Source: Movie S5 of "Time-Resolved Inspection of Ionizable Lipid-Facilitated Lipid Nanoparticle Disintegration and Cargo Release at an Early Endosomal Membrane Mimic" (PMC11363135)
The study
A cell-free assay. Single lipid nanoparticles (LNPs) carrying mRNA and the ionizable lipid DLin-MC3-DMA are tethered by NeutrAvidin-biotin to a flat anionic lipid bilayer on nanoporous silica, a simplified endosomal membrane. The pH is changed by exchanging liquid in a flow channel.

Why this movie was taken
To examine how mRNA is held at the membrane. Here the bilayer contains BMP, a late-endosome lipid that stays negatively charged at low pH, instead of POPS. The LNPs (low-DSPC type) had been taken to pH 4.5 to induce fusion; flow was set for about 100 times higher shear than in earlier experiments, and the pH is raised to 7.5. The moment of the switch is not printed. Top panel, red: Cy5-labelled mRNA (20% of the cargo). Bottom panel, green: rhodamine-labelled lipid (Rhod-DOPE) from the LNPs. The panels appear to show the same field. Imaging is from above, probably epi-illumination (not stated for this movie). Printed clock 0.0 to 27.6 s, 47 frames, about 0.6 s apart. Scale bar 5 µm.

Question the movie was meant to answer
How do the mRNA and lipid signals at the membrane behave under strong flow as pH changes from 4.5 to 7.5?

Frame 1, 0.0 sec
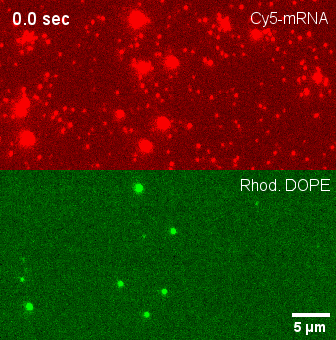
This assay strips endosomal escape down to its parts: mRNA-carrying LNPs, a flat anionic bilayer containing BMP, and a pH set by the flow. DLin-MC3-DMA is largely neutral at pH 7.5 but becomes positively charged in acid (apparent pKa around 6.4 in LNPs). At pH 4.5 it can therefore bind both BMP and the mRNA backbone, drawing the LNP into fusion and possibly tethering released mRNA to the membrane. Raising the pH under strong shear tests that tether: if charged MC3 holds the mRNA, neutralizing it should let the flow carry mRNA away.

The system appears to be in a post-fusion state, probably still acidic, though the switch is unmarked. Many small mRNA spots, presumably single molecules or small groups, lie on the membrane without detectable Rhod-DOPE, some scattered around larger mRNA clusters. The irregular clusters differ: the left-hand one sits over a clear lipid spot, a few others over faint ones, and three over no more than a trace barely above background. This is expected if most LNP lipid has dispersed into the bilayer while mRNA, and some residual lipid, stayed behind. Six compact mRNA spots still coincide with bright Rhod-DOPE, so these LNPs have probably not fused, or only partly. Because only a fifth of the mRNA carries Cy5, and lipid diluted in the bilayer falls into background, neither signal is a full count.

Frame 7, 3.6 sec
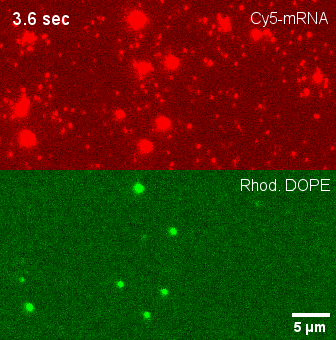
The membrane is still holding most of its mRNA against the flow: every large cluster keeps its place, and about nine in ten of the small spots keep their positions and at least half of their brightness. The cluster cores look saturated, which would hide a modest loss there. The attachment therefore withstands the shear over these few seconds. This suggests that acidic conditions persist at the bilayer and that MC3 is still charged enough to bridge mRNA and BMP, although the unmarked switch prevents confirmation.

The small spots lose nearly a fifth of their signal on average, the dimmest losing the largest share, and the losses are scattered across the membrane rather than in a front sweeping along the flow. No departing molecule can be followed, so these could be weakly held mRNAs detaching or molecules whose few Cy5 dyes have bleached.

The six LNPs that coincide with Rhod-DOPE retain both signals, with no sudden lipid loss that would indicate new fusion. The faint lipid remnants under the clusters also keep their brightness.

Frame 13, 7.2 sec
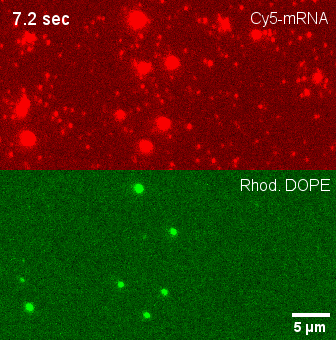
The membrane keeps most of its mRNA anchored against the flow. The large clusters hold their positions and about four fifths of the small spots still have more than half of their starting brightness, so there is still no sign of the wholesale release expected if MC3 had lost its charge and were the only tether. The bilayer is therefore probably still acidic, or neutralization has not yet freed the mRNA.

Loss continues gradually, again largest among the weakest mRNA signals: the small spots have together lost about 30% of their signal, and the fringe beside one upper cluster thins into separate points. None drifts downstream before fading, so Cy5 bleaching explains this at least as well as detachment of loosely bound molecules.

The six LNPs retain compact Rhod-DOPE, so none visibly fuses. The faint lipid remnants flicker around a constant level, so rhodamine is not measurably bleaching and the residual lipid is not spreading away.

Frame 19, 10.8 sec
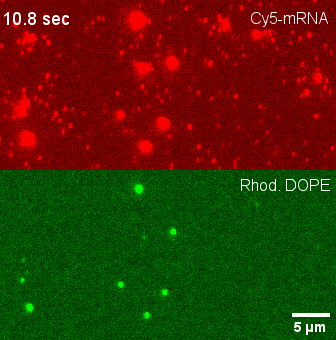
The membrane still holds its mRNA firmly under shear. Bright isolated mRNA spots that can be followed stay within about 0.1 µm of where they were, although lipids in a similar BMP bilayer on nanoporous silica diffuse freely at about 3 µm²/s (PMC12673520). The bound mRNA is therefore not riding like a single bilayer lipid; it may be held through many contacts with charged MC3, or at sites that do not move.

The irregular clusters change outline slightly, and one upper cluster resolves further into a core and separate points. These changes are almost entirely losses of signal in place, with little matching gain next to them, and a slight focus change in this interval sharpens the points. They therefore do not show mRNA rearranging. About two thirds of the small mRNA spots keep at least half of their first brightness. A few more weaken, including the small companion of a mid-field spot, but none is seen travelling with the flow, so neutralization still has no visible signature.

The six LNPs keep their place and their Rhod-DOPE, so there is no new fusion, and the faint lipid remnants are as bright as at the start.

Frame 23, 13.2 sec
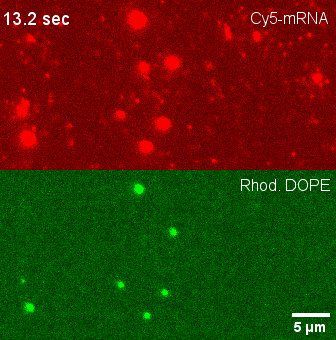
The membrane now abruptly loses its grip on most of the released mRNA, probably because the pH 7.5 buffer has reached it. As MC3 sheds its protons, the electrostatic bridge from mRNA to the BMP bilayer should fail, letting shear remove the mRNA. At 11.4 s about 70% of the small mRNA spots still had at least half of their first brightness; by 12.6 s only about 22% do, and by 13.2 s about 15%. This field-wide loss within about a second is far too fast for the earlier slow fading. A slight focus change may add to the dimming at 12.0 s, but the LNPs are back at their usual brightness by 12.6 s, so it cannot explain the loss.

The irregular clusters lose their satellites and shrink toward a core, so part of their mRNA is held more firmly. Two upper clusters extend to the same side, and hazy spots appear in new places, suggesting loosened mRNA moving or briefly rebinding under flow, though no path can be traced. Residual lipid is released too: the faint Rhod-DOPE under the mid-field cluster roughly halves and that under several others drops, while a small remnant beside the left-hand cluster and the LNPs do not fade. Some cluster mRNA was therefore probably held together with leftover LNP lipid.

The six compact LNPs keep both mRNA and Rhod-DOPE. Their mRNA is probably still packaged, with the NeutrAvidin-biotin link independent of MC3 charge.

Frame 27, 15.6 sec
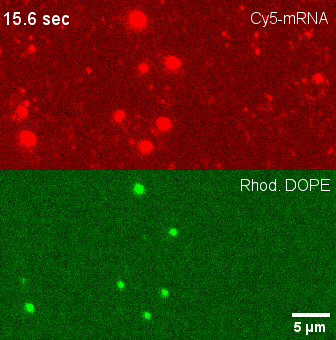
The flow is now stripping mRNA from the membrane in visible steps, and some of it moves along the surface before disappearing. The small upper-left cluster creeps about 1.2 µm in 2.4 s, roughly 0.5 µm/s, and its faint Rhod-DOPE is lost. An elongated upper cluster probably sheds a piece in the same direction, leaving a small remnant. Its neighbour also leaves a residual mRNA spot, with the main piece about 2 µm farther along by the end. That cluster's faint Rhod-DOPE has gone from its old place and a weak lipid spot appears just ahead of the departing piece, so the mRNA probably leaves together with residual LNP lipid. The slow travel of the upper-left cluster suggests mRNA still dragging on the fluid bilayer, perhaps through a shrinking number of charged MC3 contacts as pH rises. Other spots seem to jump several micrometres between frames, probably making weaker contact, though their identities are uncertain. This directional movement supports detachment over bleaching.

The six LNPs stay fixed with their Rhod-DOPE. One gains mRNA signal at the end without gaining lipid, probably because passing mRNA overlaps or briefly sticks to it. The left-hand cluster's mRNA core persists although its lipid has dimmed by about a third, so some released mRNA remains firmly held.

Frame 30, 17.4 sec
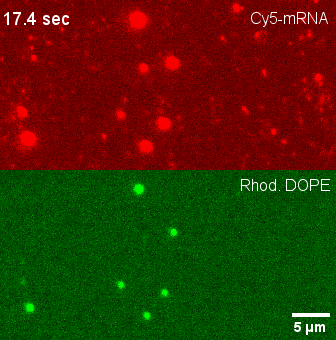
The flow now carries released mRNA along the bilayer at very different speeds but in nearly the same direction, so individual cargoes probably differ in how strongly they remain coupled to the membrane. The piece that left the upper-right cluster can be followed for about 11 µm in 1.8 s, a steady 6 µm/s, while the upper-left cluster creeps about 1.3 µm, near 0.7 µm/s. A weak Rhod-DOPE spot accompanies the fast piece in successive frames, a little under 2 µm ahead of it, as expected if lipid is imaged about 0.3 s after mRNA. This cargo is therefore probably an mRNA-lipid remnant rather than bare mRNA. A third spot, if it is one object throughout, slows from roughly 7 to 3.5 µm/s and shows no detectable lipid. Fewer remaining MC3 contacts would let cargo slide or hop faster, though differences in size or height in the flow could contribute.

The left-hand cluster loses its fringe, but its core persists over a fainter Rhod-DOPE remnant, perhaps a partly fused LNP still holding cargo. The six compact LNPs stay put, and the one that had gained mRNA has lost the excess, supporting a passing molecule rather than a change in its own cargo.

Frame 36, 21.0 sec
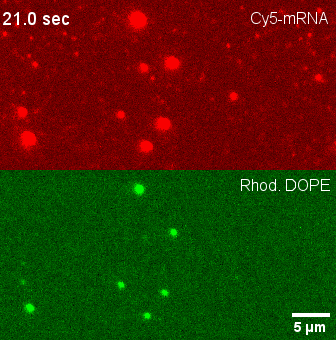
The membrane has now shed most of its loosely held mRNA, and the flow is carrying bright cargo along it, apparently mRNA still joined to LNP lipid. One mRNA spot can be followed for about 21 µm in 3 s, averaging 7 µm/s, with weak Rhod-DOPE ahead of it in some frames. A later one moves at nearly 6 µm/s with a Rhod-DOPE spot ahead of it in every frame, keeping the 1 to 2 µm lead expected from later imaging of lipid. It apparently passes a dim mRNA spot that creeps on separately at about 0.4 µm/s. So carrying lipid does not by itself tether a cargo; weak, transient membrane contact would fit the fast remnants beside a slowly dragged tether, though size or height in the flow could also differ. The upper-left cluster also slows, from about 0.7 to 0.25 µm/s, so its grip is not simply failing steadily.

The fine mRNA spots on the right have largely cleared, but a bright one there stays. The left-hand core and a mid-field spot also persist over faint Rhod-DOPE, suggesting mRNA retained with residual LNP lipid. The six compact LNPs keep their lipid, but the one with the least mRNA has lost about a fifth of its mRNA signal since release began, through slow leakage or bleaching. A bright Rhod-DOPE spot seen once at 19.2 s matches no mRNA spot, so it is probably a passing lipid particle with little labelled mRNA rather than fusion.

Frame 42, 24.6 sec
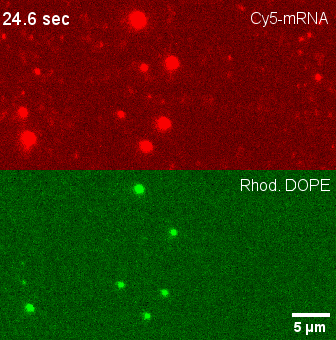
The membrane's remaining weak tethers are still being dragged along by the flow, while faster cargo leaves with LNP lipid attached. The bright right-hand mRNA spot travels about 7 µm in 1.2 s toward the edge of view with its Rhod-DOPE spot still ahead of it, and another cargo crosses the lower left at about 3.5 µm/s, also with lipid ahead of it. The lead is 1 to 2 µm and roughly scales with speed, as expected if lipid were imaged about 0.3 s after mRNA. These cargoes are therefore most likely mRNA-lipid remnants.

The upper-left mRNA cluster keeps creeping at about 0.25 µm/s. A small mRNA spot that had trailed behind it draws closer, sits against it at 23.4 to 24.0 s and can no longer be separated from it at 24.6 s, so the smaller cargo probably drags less on the membrane. A dim right-hand spot creeps at about 0.4 µm/s, consistent with persistent membrane drag. A streak along the flow, seen only at 22.2 s, is probably faster mRNA.

The six LNPs and the left-hand core stay anchored. The lower-left LNP gains a faint downstream mRNA tail without visible lipid change, probably briefly caught mRNA.

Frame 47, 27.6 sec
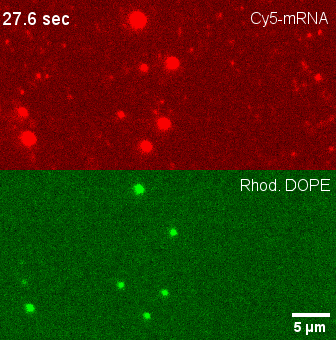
The flow is still moving the remaining weakly held mRNA past and away from its neighbours. The upper-left mRNA cluster, single at 24.6 s, elongates and resolves into two spots by 25.8 s, and the smaller spot moves about 1 µm farther by the end while the main one creeps at only about 0.2 µm/s. Because a separate small spot had just merged with this cluster from behind, the likeliest reading is that this mRNA slid past the slower one, though a true split of the cluster cannot be excluded. Either way, neighbouring mRNAs drag differently on the same membrane. Two other dim mRNAs creep downstream at about 0.3 µm/s. The mRNA tail of the lower-left LNP stretches and seems to detach, leaving the LNP compact, which supports briefly caught cargo.

The six LNPs end with mRNA and Rhod-DOPE in place. The one with the least mRNA has lost about a third of its mRNA signal since release began but no lipid, so its cargo is leaking slowly or bleaching. The left-hand core persists over faint lipid. A right-hand mRNA spot also stays put, dimmer than before and without visible lipid, so not all retention needs a detectable LNP remnant. Overall, the membrane held mRNA under shear, then lost much of it abruptly, consistent with MC3 deprotonation, while BMP alone, being anionic, should not bind mRNA. The unmarked switch leaves that timing inferred.

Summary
In acid, ionizable MC3 is positively charged and can bridge mRNA to the anionic BMP bilayer; neutral pH should remove that bridge. At 0.0 s, many small mRNA spots lie on the membrane without detectable Rhod-DOPE, and irregular mRNA clusters sit over weak or trace lipid, presumably left by earlier fusion. Six compact LNPs keep both signals throughout, so their mRNA is probably still packaged, though the one with the least mRNA loses about a third of its mRNA signal after 13 s.

Until about 11.4 s the membrane holds most of its mRNA against the flow: spots stay in place and fade only gradually, about as expected for Cy5 bleaching. Between 11.4 and 13.2 s the share of small mRNA spots with at least half of their first brightness drops from about 70% to 15% and clusters shrink, probably as pH 7.5 buffer arrives and MC3 deprotonates. Several clusters lose faint lipid too. From 13.8 s, loosened mRNA travels downstream, some creeping at 0.2–0.7 µm/s and some moving at about 3–8 µm/s, and the brightest fast cargoes carry Rhod-DOPE. By 27.6 s most unpackaged mRNA is gone, but a few cores persist. No LNP visibly fuses.

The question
Largely answered for this field. The released mRNA stays bound and immobile under flow at first (0.0–11.4 s), then detaches abruptly (12.0–13.2 s) and is carried along the membrane (to 27.6 s). The compact LNPs keep their Rhod-DOPE and most of their mRNA, which argues against defocus as the cause, and the loss within about a second is too fast for bleaching. Lipid in compact LNPs is stable, but faint lipid under fused remnants is partly removed with the mRNA; lipid already diluted in the bilayer cannot be followed. This supports charge-dependent mRNA binding on a BMP membrane. However, the switch is unmarked and the movie has no constant-pH flow control, so a change in shear could contribute. Release is also incomplete: some mRNA cores remain at 27.6 s.

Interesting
1. mRNA moves at two broad speeds in one flow. Slow cargo may drag several MC3 contacts through the bilayer, while fast cargo hops or barely touches it. One small mRNA probably even slides past a slower neighbour. The contrast is clear in a few tracks, but its cause is uncertain. Faster imaging across shear rates, with mRNAs of defined length, would test this.

2. Some mRNA resists release. The left-hand and mid-field cores sit over faint Rhod-DOPE, which roughly halves after the release while mRNA remains, suggesting partly fused LNPs; a right-hand spot ends without visible lipid, so other traps may exist, such as bilayer defects. Retention is certain for this period, its mechanism is not. Longer washing, RNase access and membrane-defect imaging could separate these.

3. Some mRNA leaves with LNP lipid. The brightest fast cargoes have Rhod-DOPE 1–2 µm ahead of them, one of them in every frame for about 3 s, as expected if lipid is imaged about 0.3 s later. One such cargo left a cluster whose faint lipid vanished at the same time. Dimmer fast cargoes show no detectable lipid. Confidence is good for these few cargoes, but how common they are is unknown. Simultaneous two-colour imaging and labelled MC3 would show whether MC3 travels with them, which could affect the mRNA's availability for translation.

